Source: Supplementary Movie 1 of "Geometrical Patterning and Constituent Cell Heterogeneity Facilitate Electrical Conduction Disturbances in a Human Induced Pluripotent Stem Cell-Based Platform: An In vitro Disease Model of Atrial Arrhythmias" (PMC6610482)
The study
The authors turn human induced pluripotent stem cells (line 201B7) into atrial-like cardiomyocytes with retinoic acid, grow them as flat sheets in hand-cut silicone moulds, and use optical mapping to study how sheet shape and added atrial fibroblasts affect electrical conduction.

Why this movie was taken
It is the recording without electrical stimulation, made before pacing. The sheet is cardiomyocytes only, in the narrow isthmus mould: a strand 1 to 2 mm wide opens abruptly into a wide circular area (6 mm radius) on the right. The recorded field runs mainly from this transition to slightly beyond it. Cells carry the voltage-sensitive dye FluoVolt; blebbistatin stops contraction. Grey is presumably the camera image of the preparation and the colour overlay the processed voltage signal; the colour scale is not given. Field about 5.76 x 4.8 mm; sampling 5 or 10 ms per frame, which one is not stated; no clock is printed.

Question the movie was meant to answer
Where does spontaneous electrical activity first appear in the field, and how does it spread, if at all?

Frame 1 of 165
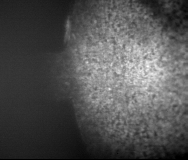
The atrial-like cardiomyocytes are electrically quiet at this moment, probably resting between spontaneous beats: the voltage overlay is absent everywhere, although its unstated threshold could hide small or slow depolarisations. The cells form a continuous, finely mottled sheet filling the wide chamber, which narrows abruptly at its curved edge into the strand. The strand is only faintly visible, so activity there may be harder to detect; uneven illumination, dye loading or sparser cells could each explain this.

In such sheets, an action potential normally starts when inward sodium and calcium currents depolarise a cell, and gap junctions pass current to its neighbours until they fire too. FluoVolt in the membrane brightens with depolarisation, while blebbistatin blocks myosin so that excitation can be followed without contraction. iPSC-derived cardiomyocytes often beat unprompted, because weak inward-rectifier potassium current holds their resting potential poorly, and pacemaker current and calcium cycling can push it to threshold.

With no stimulus, the recording asks which cells fire first and whether their neighbours follow. Geometry matters: a wave leaving the strand must charge many resting cells at once, a source-sink mismatch that can slow or block it, whereas a wave entering from the chamber has the easier load. This frame shows neither an origin nor a direction yet.

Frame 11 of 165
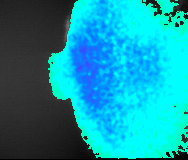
The sheet has begun to fire. The voltage overlay stayed absent through frame 9, so the cells were quiet or below its threshold. At frame 10 cardiomyocytes at the strand mouth and in the adjoining chamber depolarised together, in a patch reaching about 2 mm into the chamber. One frame later nearly all visible cells have followed, apart from parts of the outer corners. Signal is strongest in a band of chamber cells just inside the mouth, which crossed threshold first and are therefore probably furthest through their upstroke. This order suggests that excitation spreads from the mouth into the chamber, as gap-junction current brings resting neighbours to threshold.

Along the axis the active boundary moved at least 1.6 mm in one frame, to the edge of the field: 16 cm/s or more at 10 ms sampling, twice that at 5 ms. Published atrial-like sheets span a wide range, from about 5 cm/s (PMC5509676) to above 40 cm/s (PMC10373292), so this does not settle the sampling interval.

The overlay stops a short way into the strand, where the preparation is dim. A focus at the mouth and a wave arriving unseen through the strand would look alike here.

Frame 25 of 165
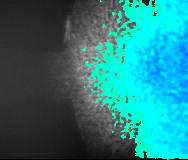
The sheet has fired an action potential and is now repolarising, beginning on the strand side. Chamber cells near the strand mouth led at frame 11. Two frames later the far chamber had caught up and showed the deepest signal. The signal peaked around frames 13 to 14, dropped, paused briefly around frames 16 to 18, then fell again until the strand lost the overlay by about frame 23, followed by the near chamber. The far chamber is still active. This reversed gradient suggests that excitation travelled from the mouth into the chamber and recovery followed in the same order. Weak signal makes the strand and rim drop below threshold early, but cannot alone explain the reversal.

Underneath, fast inward current probably drove the upstroke, calcium current may have held the brief pause, and potassium currents now restore rest. Whether the beat began in the strand, at the mouth or outside the field remains unresolved.

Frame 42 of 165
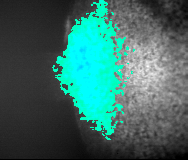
The atrial-like sheet has finished one beat and begun another, again with its leading region visible. By frame 28 nearly every cell had recovered, leaving only specks of voltage signal in the far chamber, which supports recovery in the same order as excitation. The sheet then stayed quiet from frame 29 to frame 41, with no signal above threshold anywhere. Now cells at and just inside the strand mouth have depolarised, strongest just within the chamber, while the far chamber is still at rest. The same region led the previous beat, so this is a repeating pattern.

The active patch extends into the chamber and along its rim, consistent with gap-junction current spreading from the mouth. A focus there is possible, but a wave arriving through the dim strand would look similar. The two beats first appear at frames 10 and 42, a cycle of 32 frames (160 or 320 ms). That is brisk for spontaneous beating: fast automaticity, or possibly re-entry outside the field, could drive it. The abrupt start gives no sign of a slow pacemaker depolarisation, but one below threshold would be hidden.

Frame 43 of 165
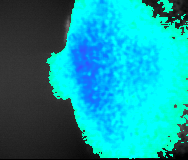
The second beat has swept the chamber: within one frame (5 or 10 ms), cardiomyocytes beyond the earlier active patch depolarised as far as the edge of the field opposite the mouth. The threshold boundary moved at least 2 mm away from the strand mouth before leaving view, an apparent 20 cm/s or more at 10 ms sampling, or 40 cm/s at 5 ms. Both lie within the wide range reported for iPSC-derived atrial sheets (PMC10373292), so speed alone cannot identify the sampling interval, and one coarse step gives only a rough value.

Cells just inside the mouth, active first, have depolarised further, so their upstroke was still under way. The signal fades with distance from them, and the outer corners are still largely silent, as expected if sodium current fires successive cells through gap junctions; dim corners could also cross threshold late.

The wave spreads without block along the visible axis of the chamber. The strand's active area fills its width but lengthens by only about 0.3 mm, probably because its signal is weak, so entry from the strand remains as possible as a focus at the mouth.

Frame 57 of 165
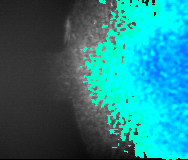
The sheet has completed its second activation and is repolarising from the strand side again. By frame 44 the outer corners, largely silent at frame 43, had fired too, so no visible chamber region was blocked. The voltage signal peaked around frames 45 to 46, dropped, then held almost level from about frame 48 to frame 50, as expected if calcium current briefly balances potassium current. It then declined again and the fall steepened: the strand dropped out around frame 55, and by frame 57 the near chamber is mostly below threshold while the far chamber is still depolarised.

Mouth cells stayed above threshold for about 14 frames (70 or 140 ms), a threshold-dependent measure of action potential duration. The recovery edge is not a mirror of activation: cells opposite the mouth outlast those along the rim, probably because the rim signal is weaker.

This recovery phase resembles frame 25, 32 frames earlier, so recovery repeats at the same interval as onset (160 or 320 ms). Repeated order supports a stable source at or beyond the mouth, without separating focus from strand entry.

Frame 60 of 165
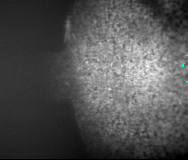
The sheet has now finished its second beat: within three frames (15 or 30 ms) nearly all cardiomyocytes fell below threshold, leaving only specks in the far chamber opposite the mouth. This matches frame 28, strengthening the 32-frame cycle and pointing to a regular source.

The recovery edge moved away from the mouth at roughly 1 mm per frame, about half the apparent speed of activation. It is probably not a wave that cells pass on, but each cell's outward potassium current ending its own action potential in the order they fired, smoothed by gap junctions. The slower edge means far-chamber cells stayed above threshold a few frames longer than mouth cells. Stronger signal along the central axis could explain this without truly longer action potentials, because the outer corners fired last yet fell silent before the axis.

No new activity has appeared at the mouth, and no wave has turned back through the recovered chamber, so this beat shows no re-entry within view.

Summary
The atrial-like cardiomyocytes act as one electrically coupled sheet: cells that fire pass current, presumably through gap junctions, to resting neighbours. The sheet is probably at rest from frame 1 to frame 9. The first beat appears at frame 10 at the strand mouth and adjoining chamber; most of the field is active at frame 11 and the far chamber has caught up by frame 13. Recovery starts on the strand side (frame 25) and is nearly complete by frame 28.

The second beat shows the same order. Mouth and near-chamber cells are depolarised at frame 42 while the far chamber rests; most of the chamber follows at frame 43 and the corners by frame 44. Repolarisation moves outward again (frame 57), leaving specks at frame 60. The rhythm then continues: further beats begin at frames 74, 106 and 138, making five in all, each with the same order, and the sheet is quiet again from frame 157 to the end. The cycle is about 32 frames (160 or 320 ms at 5 or 10 ms sampling). Sodium, calcium and potassium currents probably drive upstroke, slow phase and recovery, but the dye reports only voltage.

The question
Answered for the field, not for the source. In all five beats activity first appears at the strand mouth and the adjoining chamber, then spreads across the wide chamber without visible block, at about 2 mm per frame (roughly 20 or 40 cm/s). The voltage peak, which depends less on threshold than first appearance, also moves outward from the mouth, reaching the far edge about 1.5 frames later. The recovery sequence agrees but is weaker evidence, since it also depends on action potential duration and signal strength. First appearance is not necessarily origin: the strand is dim, and a wave travelling along it could go undetected until the mouth. Two companion recordings with shorter cycles (25 and 20 frames), presumably of paced sheets, show the same mouth-to-chamber order, so this pattern cannot separate a focus at the mouth from entry through the strand. Anything outside the field is also unresolved.

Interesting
First, the rhythm is fast and very regular: about 190 or 375 beats per minute, with each cycle only a small fraction of a frame longer than 32. The first visible patch is smaller in each beat, as expected from this drift against the camera rather than a shrinking source. Spontaneous stem-cell-derived atrial sheets elsewhere beat at about 78 per minute from one site, while induced rotors cycled every 312 ms (PMC5509676). Rapid automaticity and re-entry outside the field both remain possible; I am sure of the repeat, not of the mechanism. Imaging the whole mould, then testing overdrive pacing and pacemaker-current block, could help separate them.

Second, the recovery edge moves at about half the apparent activation speed. At half of each region's own displayed signal, the central far chamber still stays active about one frame longer than the near chamber, but the outer corners, which fire last, do not. Action potentials may be longer in the central far chamber, or the display may distort timing where signal is strong. Confidence is low; duration maps from unprocessed fluorescence, with pacing from the opposite side, would test it.

Third, if the wave does come from the strand, it crosses the abrupt expansion without visible failure in five successive beats despite the source-sink mismatch, suggesting adequate excitatory current and coupling. Confidence is low because entry was not seen. Faster recording with brighter strand signal, pacing from each side, and partial sodium-channel or gap-junction block would measure the safety margin.

